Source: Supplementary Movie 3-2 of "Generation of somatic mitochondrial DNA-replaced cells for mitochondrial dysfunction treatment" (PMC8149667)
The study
The authors lower the mitochondrial DNA of cultured human fibroblasts with a mitochondria-targeted endonuclease, then incubate the cells with mitochondria isolated from another human cell line, and test whether donor mitochondrial DNA can replace the cells' own.

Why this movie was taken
It belongs to a set comparing how differently treated normal human dermal fibroblasts (NHDFs) interact with added mitochondria. If it is 3-2, the cells are naïve NHDFs, without endonuclease treatment. Red is DsRed2 carried by the isolated donor mitochondria; the fibroblasts are unlabelled and seen in the phase image. Single panel, one image every 30 min for 144 h from the start of coincubation, with a printed clock. Scale bar 250 µm.

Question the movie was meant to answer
Where does the red donor material go relative to the fibroblasts, and how do its signal and the cells change over time?

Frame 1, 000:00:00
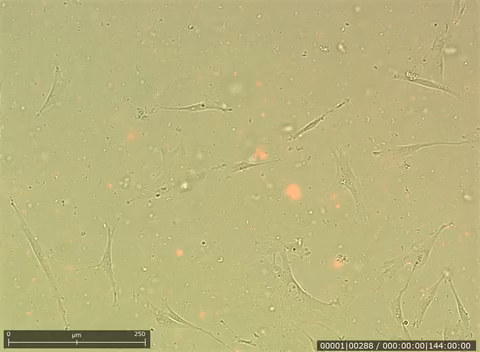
Human dermal fibroblasts are starting to share a dish with mitochondria isolated from another human line, and most of the donor material still lies outside them. The fibroblasts are sparse and well attached. Most are slender spindles and a few are broadly spread, with long processes and little contact between neighbours, so they have room to crawl and divide. They move by extending adhesive protrusions at the front and retracting the rear, sampling fluid and particles from their surroundings as they go.

DsRed2 marks the donor material. Its patches mostly sit in cell-free spaces, and many are far larger than a single mitochondrion. The largest, about 30 µm across, is probably an aggregate, though a leftover donor cell is possible. Blurred patches may still be settling. A few spots overlap or touch fibroblasts, but at this magnification contact cannot be told from internalization. Unlabelled granular clumps, some against cells, may be debris or donor material without detectable DsRed2.

In other work, cells take up isolated mitochondria by macropinocytosis and related endocytic routes, after which the organelles may be degraded in lysosomes or persist. The movie can follow DsRed2 protein between these fates, but it cannot show whether donor mitochondrial DNA survives or replicates. The cells are probably naïve, with their own mitochondrial DNA intact.

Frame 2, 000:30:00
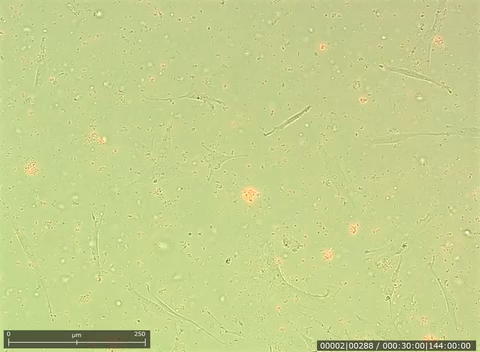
Donor material is probably settling onto the fibroblasts' substrate. Dark granules now dot the dish floor, and DsRed2 patches that were smooth blurs appear as clusters of fine particles, although a focus change between frames sharpens this effect. The large central patch, if it is the same one, has shifted relative to the nearby cells and looks granular. That favours a loose mitochondrial aggregate over the leftover donor cell I considered earlier.

The fibroblasts remain attached and motile after allowing for a shift of the whole field. One spindle shortens from about 130 to 100 µm, mainly by drawing in one end, as expected when adhesions release and actomyosin contracts the tail. A central cell changes from a bipolar spindle to a branched, three-armed form, probably by extending new protrusions.

Most DsRed2 still lies between cells. A few clusters sit beside or over fibroblasts, including the broad one, so settling is bringing cargo within reach, but uptake is not demonstrated.

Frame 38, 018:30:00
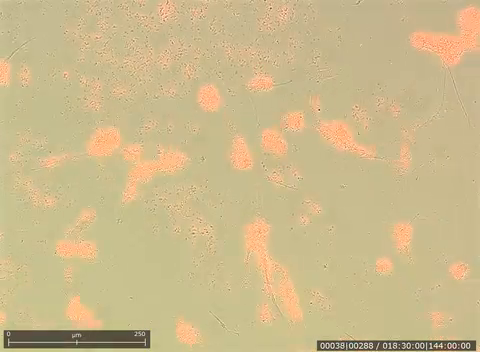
The fibroblasts are probably sweeping donor material off the dish and gathering it on or in themselves. By 2:30 a few cells already carry DsRed2 on their bodies or tips. By 6.5-9.5 h scattered clusters give way to elongated, cell-shaped masses, which then grow, change shape and relocate between neighbouring times. Thin fibroblast processes emerge from several, including the spindle-like mass now about 120 µm long. The floor around many masses is nearly bare, while a particle carpet persists elsewhere. Settling alone would not produce such cell-shaped masses and local clearing, so crawling cells are probably pulling in adherent particles by traction and membrane flow, much as migrating cells clear beads from a substrate in other work (PMC2195451).

Isolated mitochondria cannot make new DsRed2 from a nuclear gene, so the growth of DsRed2-bright area from under 1% to roughly 12% of the field most likely reflects settling and concentration; the changed background makes intensity itself unreliable. Some compact, roughly 40 µm masses may be loaded or coated cells, or free aggregates. Endocytosis probably accompanies collection, but coating and internalization remain indistinguishable here.

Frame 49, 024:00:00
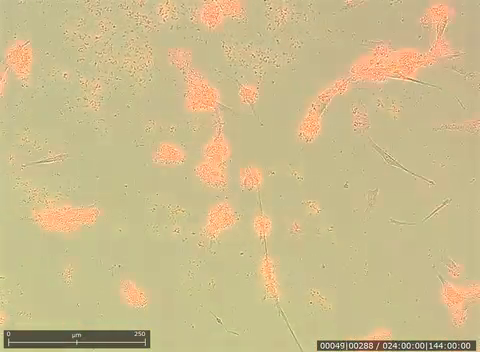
The fibroblasts are most likely carrying their donor load as they crawl, while still harvesting particles from the dish. The left-hand cluster stretches and splits into separate masses between about 20:30 and 21:00. One elongated mass then crosses the central particle patch, which is much sparser by 23:00, strengthening the case for active collection. Another mass moves roughly 90 µm in 3 h and sends an extension into the upper carpet by 24:00. Such directional, shape-changing travel makes a passive free aggregate unlikely for these masses.

Contacts are dynamic: a separate mass elongates and joins the upper-right group, forming a chain over 300 µm long, probably several cells bridged by processes or sticky cargo rather than a fused cell. Lower down, clumps sit bead-like along thin processes, consistent with surface or internal cargo.

Thin spindles with little detectable DsRed2 also occupy cleared areas, so loading is uneven. The cells are probably also proliferating: in a cleared area a round cell without detectable DsRed2 appears at 20:30, pinches into two lobes at 21:00, and has given way to flat cells by 22:30, as expected of mitosis. Internalization remains unproven.

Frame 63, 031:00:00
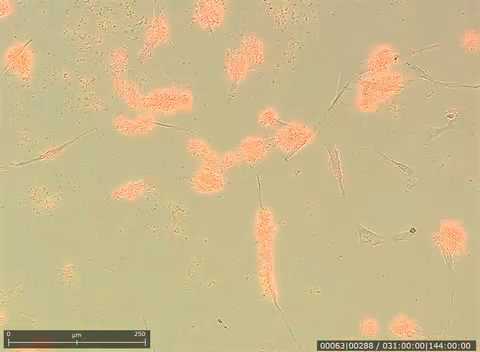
Loaded fibroblasts are crawling over long distances, meeting and parting, and still harvesting. The broad mass at the lower left extends a front and travels roughly 250 µm in 7 h, reaching the centre and linking with other loaded cells there. Such persistent travel needs a living motor, probably actin-driven protrusion with tail retraction, and suggests that the load does not stop migration. Meanwhile the long upper-right chain breaks up, its lower mass leaving near 28:30-30:00, which supports bridged cells rather than fusion.

The beaded clumps rearrange: the upper ones move and merge, and by 31:00 the lower pair forms a continuous column about 170 µm long. Surface transport of cargo or overlapping cells could explain this. The upper central carpet has largely gone, with loaded masses now there.

Lightly loaded spindles persist, and one divides. It draws in its ends at 27:30, is a smooth ball at 28:00, and by 29:00 has become two small cells joined by a thin strand, none with detectable DsRed2. Proliferation therefore adds cells without visible cargo. Another spindle, beside a dark granule, shows two separate small bodies at 31:00, but with no rounding beforehand, so one stretched cell is likelier than daughters. Internalization remains unresolved.

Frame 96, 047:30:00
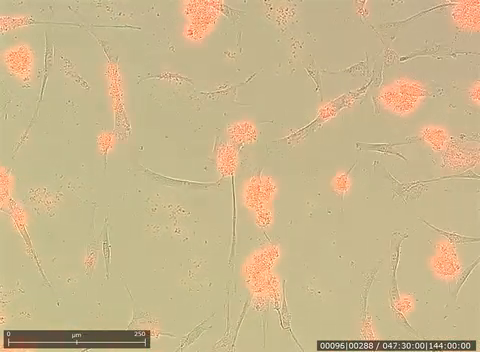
The fibroblasts keep crawling with their cargo and continually re-sort it, joining into clusters and separating again. By 34:00 both the central chain and the 170 µm column have broken into compact masses, so neither was a fused cell. Lower masses later gather into one about 110 µm long, with several processes radiating from it, so it probably holds several fibroblasts.

Clearing is local. The upper-left carpet shrinks as loaded masses work through it, while patches of particles farther down stay almost unchanged. That argues for collection by cells rather than spontaneous detachment.

More thin fibroblasts with little DsRed2 are now visible, and division probably contributes, alongside immigration and separation from clusters. One loaded spindle rounds up beneath its cargo at 35:30-36:00; by 37:30 more than one spindle extends from that place and the load has parted between them, so cargo may be shared out at division. At 44:30-45:00 a cell tethered to a heap rounds up, then re-extends by 46:30, so it is alive rather than dying, although two daughters are not resolved. In a long spindle right of centre, DsRed2 is concentrated mid-body, consistent with perinuclear endosomes or a surface clump. Internalization remains unproven.

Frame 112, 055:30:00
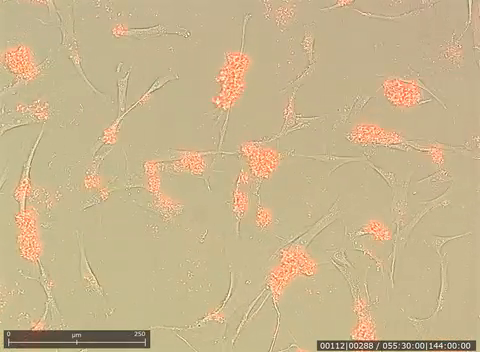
The fibroblasts are still hauling and re-sorting their DsRed2 load while they proliferate, and the largest loads now look like mounds standing above the dish. When focus slips at 51:00-51:30, the thin cells blur while the tallest masses stay sharper, so these are thick piles or thick loaded cells. The coarser, brighter grain seen afterwards is probably only the new focal plane.

One mass advances about 120 µm from the upper edge and ends up elongated, with a process at each pole, as expected for a bipolar fibroblast carrying it. Central masses link into a chain by 53:00, then partly separate. The chain's left member extends onto a previously untouched particle patch, consistent with renewed harvesting.

Two fibroblasts divide. One without visible cargo is a smooth ball at 49:30, two touching balls at 50:00 and two spread cells at 50:30. The other, a spindle with a load at its side, rounds up at 48:00 and splits by 48:30; both rounded bodies look free of DsRed2 while the load stays beside them, and the daughters spread against it by 49:00. A third cell rounds near 52:30 with its cargo again on its flank. That favours cargo held outside these cells, although dim internal DsRed2 could be missed.

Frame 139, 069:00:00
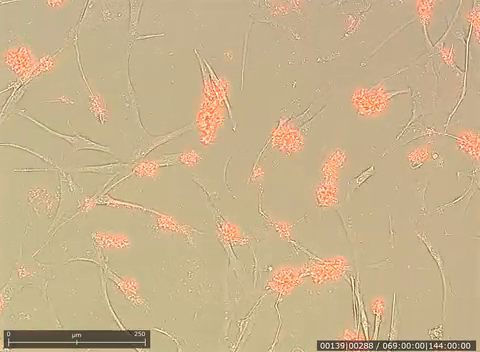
The fibroblasts are dividing the donor material unevenly: a few large heaps creep along, while many smaller loads travel with thin, active cells. The heap on the upper right stays compact and shifts only about 60 µm in 13.5 h. The elongated mass below it bends and moves about 110 µm, mostly by 64:30, then nearly stalls in a dumbbell shape without obvious processes. Big loads may hinder migration, or their carriers may have many competing contacts.

Lightly loaded fibroblasts meet these heaps. From 58:00 one small cell, its rear tip staying in place, extends a broad front over open floor and touches the central mass by 62:00. The mass then moves about 45 µm by 63:00, away from this cell and toward a thin process on its opposite edge, while a small DsRed2 lobe stays at the visitor's front. Pulling by the other process is therefore the likelier motor. Traction by visiting cells could move some heaps, so travel alone does not prove that each is a loaded cell, as I implied earlier.

The lower cluster elongates and becomes two bridged masses by 67:00, again favouring reversible adhesion over fusion. Thin fibroblasts now form longer, overlapping tracks on the left. The large masses show no clear DsRed2 loss, but persistent protein does not establish working mitochondria or internalization.

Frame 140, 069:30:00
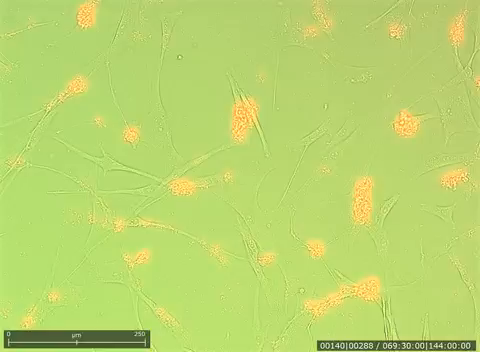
The fibroblasts have abruptly lost part of their donor load while staying attached, most likely because the dish was handled and perhaps its medium changed. The background shifts sharply, as it does at the same clock time in a companion dish, and the whole field jumps about 70 µm, so that common displacement is not migration.

Allowing for it, the central heap is almost gone, leaving thin fibroblasts and a small DsRed2 remnant. The larger lobe at the upper left also disappears, and the tall mass and lower bridged pair are reduced; within the part of the dish seen both times, DsRed2-covered area falls by about a fifth. Half an hour is too short for lysosomes to clear whole heaps while nearby loads persist; fluid shear probably detached loosely held cargo.

This is the best evidence so far that much of the bulk material sat outside the cells, and the central heap I once took for a loaded cell was mostly cargo resting on fibroblasts. The remaining loads, including the former dumbbell, now a straighter column, must be held more firmly, by adhesion, internalization or both. Brightness cannot be compared across the changed background.

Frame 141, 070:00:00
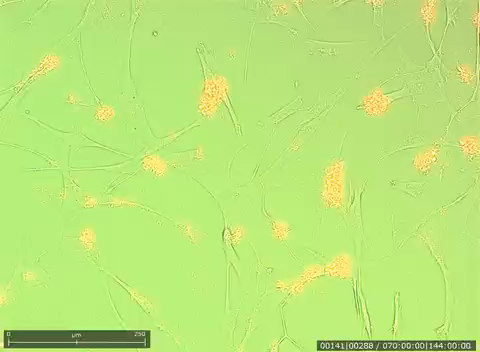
The fibroblasts are keeping the loads that survived the abrupt loss, so the detachment was mainly a brief episode. The whole field has jumped back by roughly 70 µm to almost its earlier framing. That confirms that the central heap and the larger upper-left lobe are truly gone rather than hidden out of view. The other large heaps, including the lower bridged pair, are still there with similar outlines, and DsRed2-covered area in the shared field hardly changes. Loads at the borders that vanish or appear are mostly carried out of or into view. What remains is held firmly enough to withstand this second displacement, by adhesion, internalization or both.

The cells themselves are still active. Beside the column-shaped load, a tilted spindle gives way to two narrow upright profiles, either one cell reshaping or two overlapping cells separating. The column tapers, and a thin process is now clearer at its upper end, so at least one fibroblast probably lies beneath or within it. At the lower left, a two-lobed load becomes one compact clump, probably drawn together by its carrier. The brighter background rules out reading DsRed2 loss from intensity.

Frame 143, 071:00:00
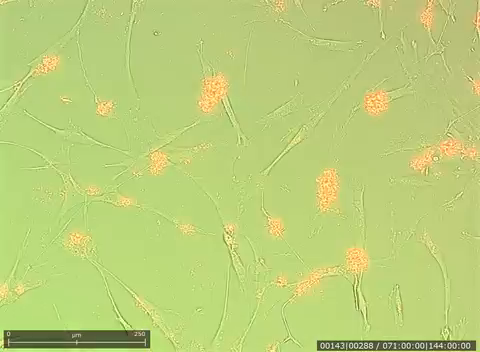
The fibroblasts are again re-sorting their remaining cargo by local pulling. The field is now nearly stationary, so these movements are real. In the lower bridged mass, the right lobe moves about 35 µm onto the neighbouring upright spindle and rounds up. The bridge thins into a process with little DsRed2, and a small clump separates at the other end. Traction from several cells probably pulls such heaps apart, which again points to adhesion rather than fusion.

On the right, one load travels about 35 µm toward its neighbour until they almost touch. A small load beside a thick cell below the centre ends up over that cell, either drawn up its surface or reached by the moving body; internalization is not shown.

The column shifts nearly 20 µm. The process at its upper end is no longer clear, while short ones now fan from its lower end, as if a hidden carrier is retracting one end and extending the other. The two largest upper heaps barely move. The background is still changing, so DsRed2 amounts cannot be compared.

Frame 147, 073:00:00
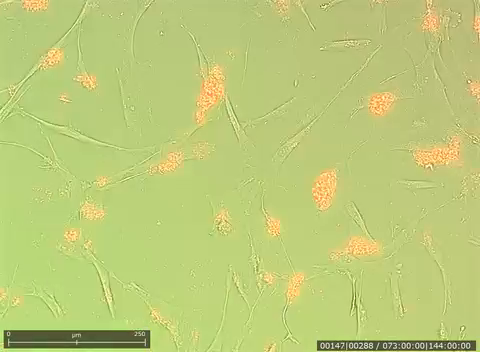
The fibroblasts are hauling cargo by pulling in long processes. Left of centre, two DsRed2 beads sit on one thin process; the outer bead slides inward, meets the inner one by 72:00, and the joined load then moves roughly 85 µm in an hour as the process disappears. That is fast for steady fibroblast crawling, so tail retraction driven by actomyosin and released tension is more likely. At the upper left, another load rises about 60 µm as the process holding it shortens. Bound cargo thus need not be internalized to travel.

Below the centre, a long loaded cell draws up into a compact granular body, through retraction or perhaps rounding; no division is seen.

The lower bridge loses its load by 72:00, splitting the pair, while the two right-hand loads merge into an 85 µm bar. The column becomes a smooth oval and its lower processes vanish, so they were probably transient and my hidden-carrier reading is weaker. Fluctuating background prevents comparing DsRed2 amounts.

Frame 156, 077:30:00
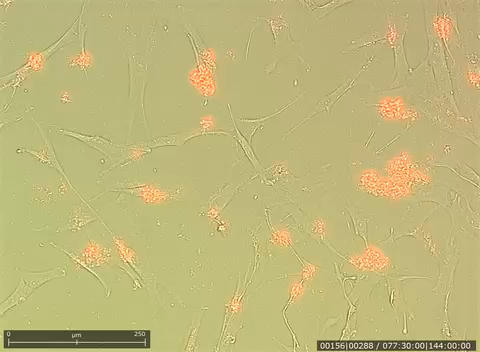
The fibroblasts are drawing cargo together in one place and parcelling it out elsewhere. The former column stays a compact oval until 75:00, then by 76:00 stretches toward the bar-shaped load to its right. It crosses most of the gap in the next hour while the bar creeps to meet it, and by 77:30 they form a single mass about 130 µm wide. The only fibroblast clearly touching the oval's underside lies on the side away from this movement, so its pull is an unlikely cause. Cells beneath or within the loads probably supply the traction, which revives the hidden-carrier reading I weakened earlier.

Other loads divide. The upper central mass rounds up and leaves its tail as a small clump on a neighbouring fibroblast by 76:00, probably a hand-off by adhesion. Below, a load splits into two beads along one process, and the lower heap's side clump pulls away on a thin process. Internalization and DsRed2 loss cannot be judged here.

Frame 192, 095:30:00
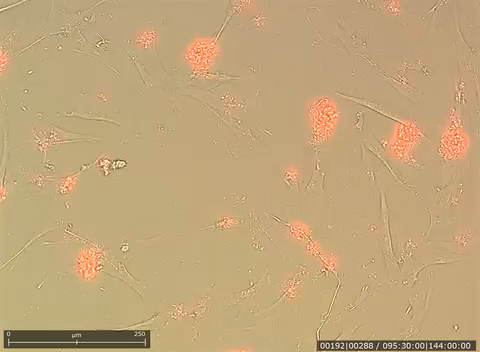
The fibroblasts are repartitioning cargo between heaps, so contact can transfer donor material as well as join it. The 130 µm merged mass stands upright by 80:30, then reaches the heap above it, forming a chain of three lobes by 83:30. Its upper lobe pinches away by about 86:30 and stays with the other heap, beside a thin fibroblast that reaches that heap. The pair touches, separates and touches again, consistent with competing traction and reversible adhesion.

The larger remainder rounds up and travels roughly 125 µm from 86:30 to 95:30. Thin, forked processes lie behind it at the end, consistent with a hidden carrier's retracting tail. By contrast, the beaded loads below stay strung along a persistent process, only closing up and tilting near 92:30, so they are probably tethered to anchored cells.

On the left, a spindle carrying a small load at 94:30 rounds into a bright ball at 95:00, its DsRed2 mainly on one flank, and is a two-part, blebbing body at 95:30. Division with cytokinetic blebbing is likely, though death is not yet excluded. Large DsRed2 loads persist, but the changing background prevents measuring loss, and internalization remains unproven.

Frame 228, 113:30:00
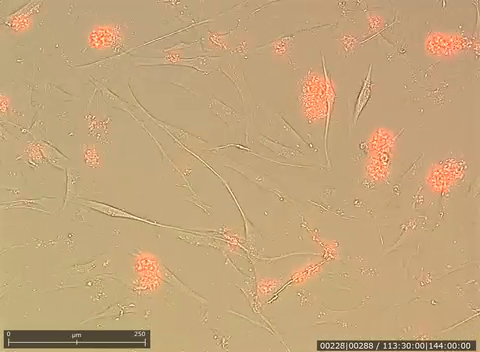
The fibroblasts are filling the open floor by dividing and spreading, while still tugging heaps apart and letting them rejoin. The blebbing body at the left flattens by 96:30 and its load stays with spread cells, so it was alive. A second rounded cell, beside a load, becomes two at 97:30-98:00 and spreads by 98:30. Others round and show two lobes at 101:00 and 105:30, then flatten within about 30 min, as expected of cytokinesis. Long, overlapping fibroblasts now cross the formerly sparse centre-left; immigration may add to them.

On the right, a spindle keeps its tip on one heap until, by 107:30, the heap has split into two lumps about 110 µm apart, the upper one still at that tip. At 110:30 a short, broad cell, probably the same one contracted, holds it by a thin process. By 113:30 the lumps have rejoined and the nearby spindle carries no obvious load. Such grip and release favours cargo held outside that cell. A round body on the lower lump swells into a clear sphere from 109:00 to 111:00 and fades by 112:00 without daughters, leaving a refractile remnant, which suggests a dying cell or large bleb rather than mitosis.

At the bottom, two heaps meet, separate and join again by 107:30, then travel roughly 90 µm up the field, while the central heap barely moves despite fibroblasts contacting it. Large DsRed2 loads persist; internalization remains unproven.

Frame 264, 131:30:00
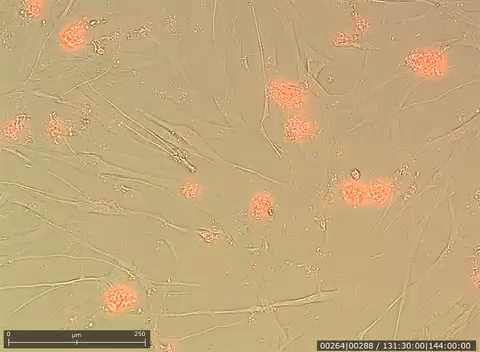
The fibroblasts are crowding and aligning into parallel tracts while still tearing donor heaps into smaller loads. The left half, sparse earlier, now holds long, overlapping cells with shared direction, as expected when elongated fibroblasts meet and guide one another. Division is still supplying cells: one without detectable DsRed2 rounds up at 121:30 and is two touching spindles by 122:00, and another rounds at 123:30-124:00 and is two blebbing, spreading bodies at 124:30. Immigration may add more.

Upper centre, a spindle lies along the large heap at 113:30. By 119:30 the heap tapers onto a thin process at its lower end, and by 122:30 a separate lump has pinched off there, consistent with cell traction overcoming cargo cohesion. The right-hand dumbbell heap turns about a quarter circle without separating, probably under competing pulls.

The beaded chain I thought was tethered breaks up by 119:30. Its upper loads condense and travel roughly 100 µm, so that anchorage was temporary.

A refractile body persists on or beside the dumbbell, probably the remnant of the swollen sphere, which favours death over mitosis there. DsRed2 stays in discrete loads, and most fibroblasts show none detectable; internalization remains unproven.

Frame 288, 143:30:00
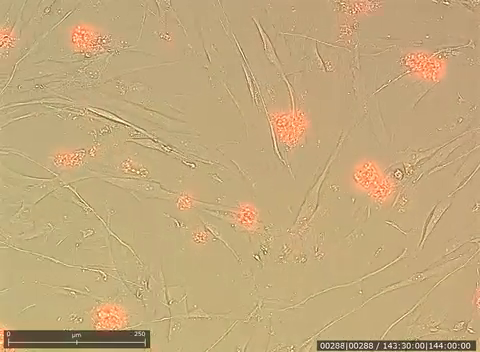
The fibroblasts end coincubation as aligned, crowded tracts that still haul donor material in a few discrete heaps. The lump that pinched off the upper central heap rejoins it by 133:30, so that split was reversible. The merged mass rounds up by 141:30 and travels roughly 65 µm after 137:30, along two long spindles that reach it, as expected if cargo slides on or is pulled by these cells. On the left, a load moves about 120 µm, mostly after 135:30.

Beside the dumbbell, a broad fibroblast spreads into open floor, with faint DsRed2 grains near its lower end; they could lie on or inside it. The round refractile body stays beside the slowly turning dumbbell for 12 h, favouring a dead cell or debris over mitosis.

After six days, DsRed2 remains mostly in heaps, and most fibroblasts show none detectable. In another human cell type, cells that had taken up DsRed2-marked mitochondria lost the signal within a week (PMC4190914), whereas a related red protein resists lysosomal breakdown (PMC9385206). Persistent heaps therefore fit material held outside cells at least as well as internal stores, and establish neither working mitochondria nor surviving donor DNA. Internalization remains unproven.

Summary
Fibroblasts crawl by protruding at the front and retracting at the rear, so material that adheres to them or their substrate becomes cargo. At 0 h, sparse fibroblasts shared the dish with scattered DsRed2 patches. Some carried DsRed2 by 2:30, and by 18:30 cells had probably swept settled particles into cell-shaped masses, leaving bare floor. Through about 31 h, masses travelled up to 250 µm, joined and separated, as expected for loaded cells linked by reversible adhesion rather than fusion. Fibroblasts divided throughout, clearly at 28:00-29:00, 48:00, 49:30-50:30, 98:00 and 122:00, and thin, lightly loaded cells became commoner. At 69:30, some heaps vanished or shrank within one frame, probably through handling, so much bulk material was likely loosely held outside cells. Surviving heaps were pulled, merged, split and passed between neighbours: two made a 130 µm mass at 77:30, which later gave up a lobe. Fibroblasts filled the floor and aligned from 113:30, through division and spreading and perhaps immigration. At 143:30, DsRed2 remained in discrete heaps, with most fibroblasts showing none detectable.

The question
The movie answers partly. DsRed2 starts mostly between fibroblasts (0 h), becomes concentrated on, around or possibly inside them (2:30-31:00), and then moves and is repartitioned with them (77:30-95:30). Its bright area grows from under 1% of the field to roughly 13% by 24-48 h, falls from about 11% to 8% around the sudden loss at 69:30, and is about 6-8% for most of the time afterwards. The step indicates that much was extracellular; because background, focus and field position change, the areas are approximate and intensity cannot be read as gain or decay. Meanwhile the fibroblasts stay motile, divide, become denser and align. Internalization is never resolved. DsRed2 protein cannot report donor DNA, organelle function or replacement, and without matched companion movies no effect of endonuclease treatment, or certain movie identity, can be established.

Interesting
1. Fibroblasts locally clear the particle carpet (18:30-47:30), while untouched patches remain. They may harvest mitochondria by traction and membrane flow before any endocytosis, as migrating cells clear beads in other work (PMC2195451). I am fairly confident of collection, not of mechanism. Inhibiting actin or myosin, and substituting inert beads, would test whether it needs motility and mitochondrial surfaces.

2. When loaded cells round up (48:00, 52:30), their bodies look free of DsRed2 while the load stays at their side, and heaps elsewhere split, rejoin and seem to pass pieces between neighbours (76:00, 86:30). Much visible cargo may thus be surface-bound and redistributable without being internalized. The side-by-side position and splitting are clear; absence of dim internal DsRed2 and true transfer are not. Membrane-labelled fibroblasts, confocal stacks and gentle trypsin or acid washing would locate the cargo.

3. Most fibroblasts show no detectable DsRed2 at 143:30, although they share the dish with large heaps. Several divisions produce daughters without visible cargo, so proliferation of unloaded cells is one likely cause; unequal supply, late arrival or degradation could add, and dim internal DsRed2 may be missed. Lineage tracking, lysosomal markers and single-cell genotyping of donor mitochondrial DNA could separate these and show whether visible load predicts replacement.

